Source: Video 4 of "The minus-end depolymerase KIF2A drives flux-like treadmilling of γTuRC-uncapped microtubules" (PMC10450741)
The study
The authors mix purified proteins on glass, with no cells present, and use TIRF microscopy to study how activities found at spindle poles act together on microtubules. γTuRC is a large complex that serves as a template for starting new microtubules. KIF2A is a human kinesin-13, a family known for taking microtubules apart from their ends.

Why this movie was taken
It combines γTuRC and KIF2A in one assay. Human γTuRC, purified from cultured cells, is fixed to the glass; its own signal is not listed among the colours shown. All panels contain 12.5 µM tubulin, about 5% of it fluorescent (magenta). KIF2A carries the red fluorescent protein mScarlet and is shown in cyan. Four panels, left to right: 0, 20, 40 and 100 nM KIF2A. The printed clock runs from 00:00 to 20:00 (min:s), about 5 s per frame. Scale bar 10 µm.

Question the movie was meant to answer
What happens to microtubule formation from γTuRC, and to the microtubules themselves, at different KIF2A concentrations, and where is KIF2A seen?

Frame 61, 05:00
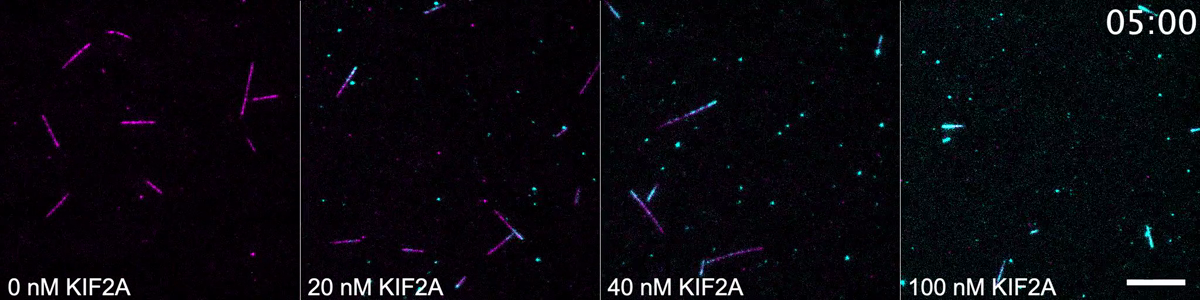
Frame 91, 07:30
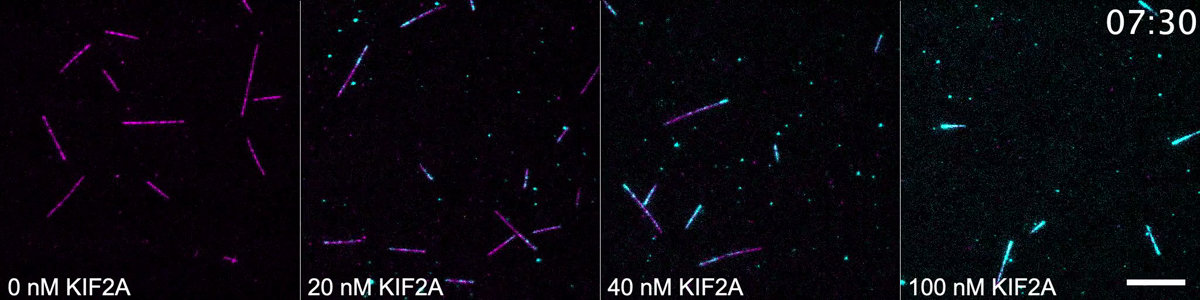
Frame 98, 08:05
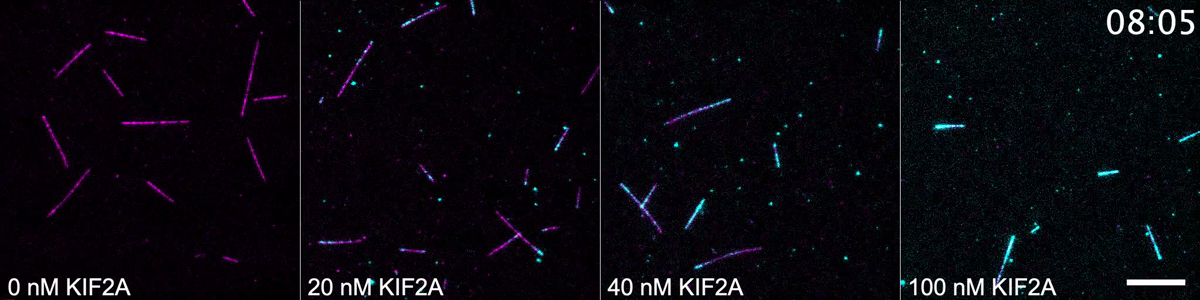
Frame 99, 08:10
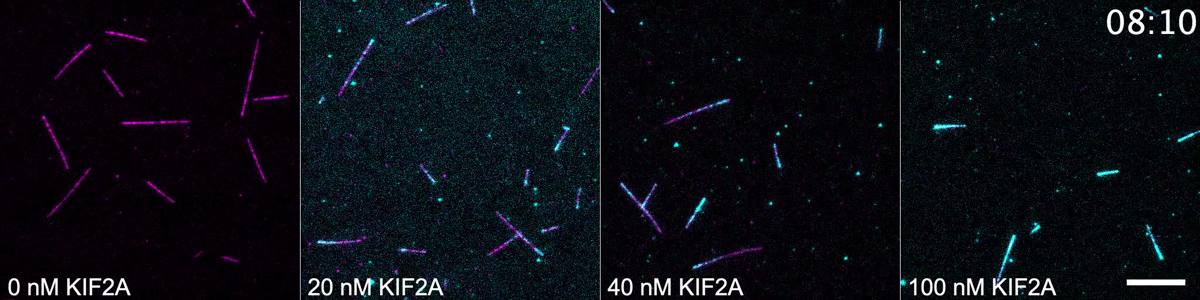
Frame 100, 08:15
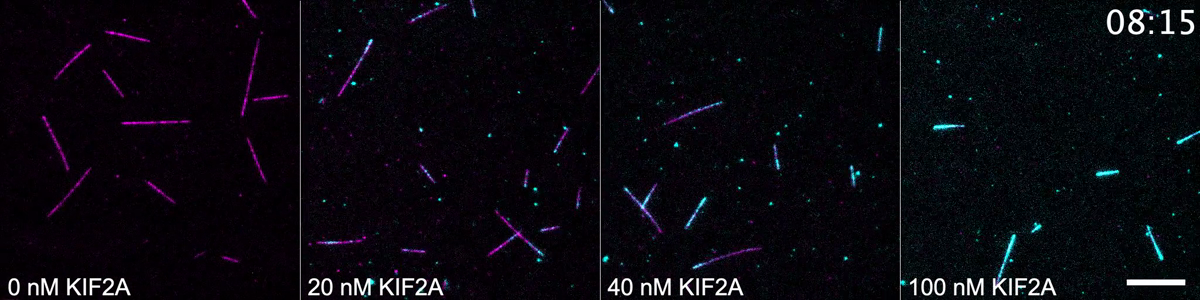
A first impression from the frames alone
KIF2A's effect on microtubule number appears late: the 40 and 100 nM populations plateau while those at 0 and 20 nM keep accumulating. Seen: at 05:00 every dose has roughly 7-10 microtubules. By 20:00 there are about 30 at 0 and at 20 nM, about 15 at 40 nM and 8 at 100 nM, so the 100 nM set hardly changes in number for 15 min while new rods still start and others vanish. Inference: KIF2A may set a birth-death balance more than it blocks the first initiation events. The step between 20 and 40 nM also looks steep, as a threshold would. Each dose has one field and γTuRC density is unseen, so uneven γTuRC loading could mimic part of this.

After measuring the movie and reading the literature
Fewer microtubules with KIF2A: start rate, not timing
In this one field per dose, high KIF2A leaves fewer microtubules at 20 minutes mainly because fewer visible ones start (8 late starts at 100 nM against 28 without it), and the paper's pooled counts already show the shortfall at about 4 minutes, so a late onset is not supported.

Two decisive tests could not be run: this movie has one field per dose, and γTuRC is not shown, so nothing can be normalised to it. What follows describes these four fields, with the paper's pooled plot as the only replicate.

The first reader's counts mostly hold. By eye the fields hold 9, 10, 7 and 7 microtubules at 5 min and 33, 29, 15 and 8 at 20 min, from 0 to 100 nM KIF2A. The 100 nM number is flat. The 40 nM number doubles, so it is not a plateau.

The reading put on this is not supported. A flat number can come from fewer starts, more losses, or both. I detected both and inspected the events in crops, removing spot pairs taken for rods. After 5 min there were 28 starts at 0 nM, about 24 at 20, 13 at 40 and 8 at 100; losses were 8, about 7, 9 and 5. Starts fall at 100 nM (p=0.001) and at 40 nM (p=0.03). So the gap with the control lies mainly in starts.

Some results go the other way. Early starts (7, 4, 3, 5) show no clear deficit at 100 nM. Losses offset 9 of 13 starts at 40 nM and 5 of 8 at 100 nM, so turnover does help to hold those numbers low. The loss rate per microtubule is about doubled at 40 nM, though not significantly (p=0.12).

A late onset is still unlikely. Fig. 4D, pooled from three experiments, is linear at all doses, with 100 nM near a third of control at 4 min and after (my readings, large error bars). The first reader named that as the refuting result. In a field this small, a 5-min comparison has about 39% power, and 7 or more rods at 100 nM has about a 12% chance. The control also added no rod until 2.2 min. The step between 20 and 40 nM is not significant (p=0.10).

The paper counts cumulatively, so standing number and losses are unplotted, but it reports the lower nucleation and more catastrophes, and proposes that destabilising the nascent microtubule is the cause. That cause is untested here: deaths below resolution would look like missing starts. MCAK was already known to reduce γTuRC nucleation, and linear accumulation is the known baseline.

One leftover: at 40 nM 5 of 17 starts reuse a site against 2 of 35 in the control (p=0.03, post hoc; 0.07 with 100 nM pooled). Unresolved stubs explain it equally well, and Fig. 4C already shows such regrowth.

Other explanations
1. Birth-death balance dominates (first reader): about 12%. For: 40 nM loses 9 against 13 starts, 100 nM 5 against 8, while 0 nM loses 8 against 28; catastrophe frequency rises from about 0.06 to 0.4 per min (Fig. 4F). Against: absolute losses hardly rise, so the gap with 0 nM is in starts. It cannot be separated from the best explanation if death comes before a rod is visible.
2. Uneven γTuRC loading: about 15% as a contributor to the exact numbers; not testable here as γTuRC is not shown. Against as the main cause: same trend in three pooled experiments at 2 nM γTuRC.
3. Real delayed onset or declining starts at 100 nM: about 5%. For: 5 early against 8 late starts, a falling rate. Against: p=0.33 and linear Fig. 4D.
4. Threshold between 20 and 40 nM: about 10%. For: about 24 v 13 late starts. Against: p=0.10, and Fig. 4E falls gently (about 4.2, 4.0, 3.0, 1.4 per min, my readings).
5. Detection bias: unlikely, since rods at high KIF2A are brighter (inference). Crowding would hide starts at 0 and 20 nM, which would make the true gap larger.

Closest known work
Nearest: PMC10450741 (source, opened): same experiment and the same dose-dependent fall in nucleation and rise in catastrophes; what is left is only the standing-number and loss counts from one field.
PMC7338055 (opened at the MCAK passages): 10 nM MCAK, another kinesin-13, reduces microtubule number from attached γTuRC; same sign, different kinesin.
PMC7280788 (opened in passages): number of human γTuRC-nucleated microtubules rises linearly with time; no kinesin-13.
PMC3282699 (search result only, not opened): kinesin-8s promote nucleation and catastrophe; different family.

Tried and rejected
Connected-component counts: crossings merge and spots count; they even give 100 nM 11-12 at mid-movie. Space-time tracks: same merging and clock-digit false tracks. Raw detector events: corrected by crops; the raw repeat-site statistic (6 of 37 at 20 nM, 6 of 19 at 40 nM) was inflated by spot pairs and withdrawn. Declining starts at 100 nM: p=0.33. Steep step 20 to 40 nM: p=0.10. Raised loss rate at 20 nM: none, 0.025 against 0.025. Duplicate frames: none.

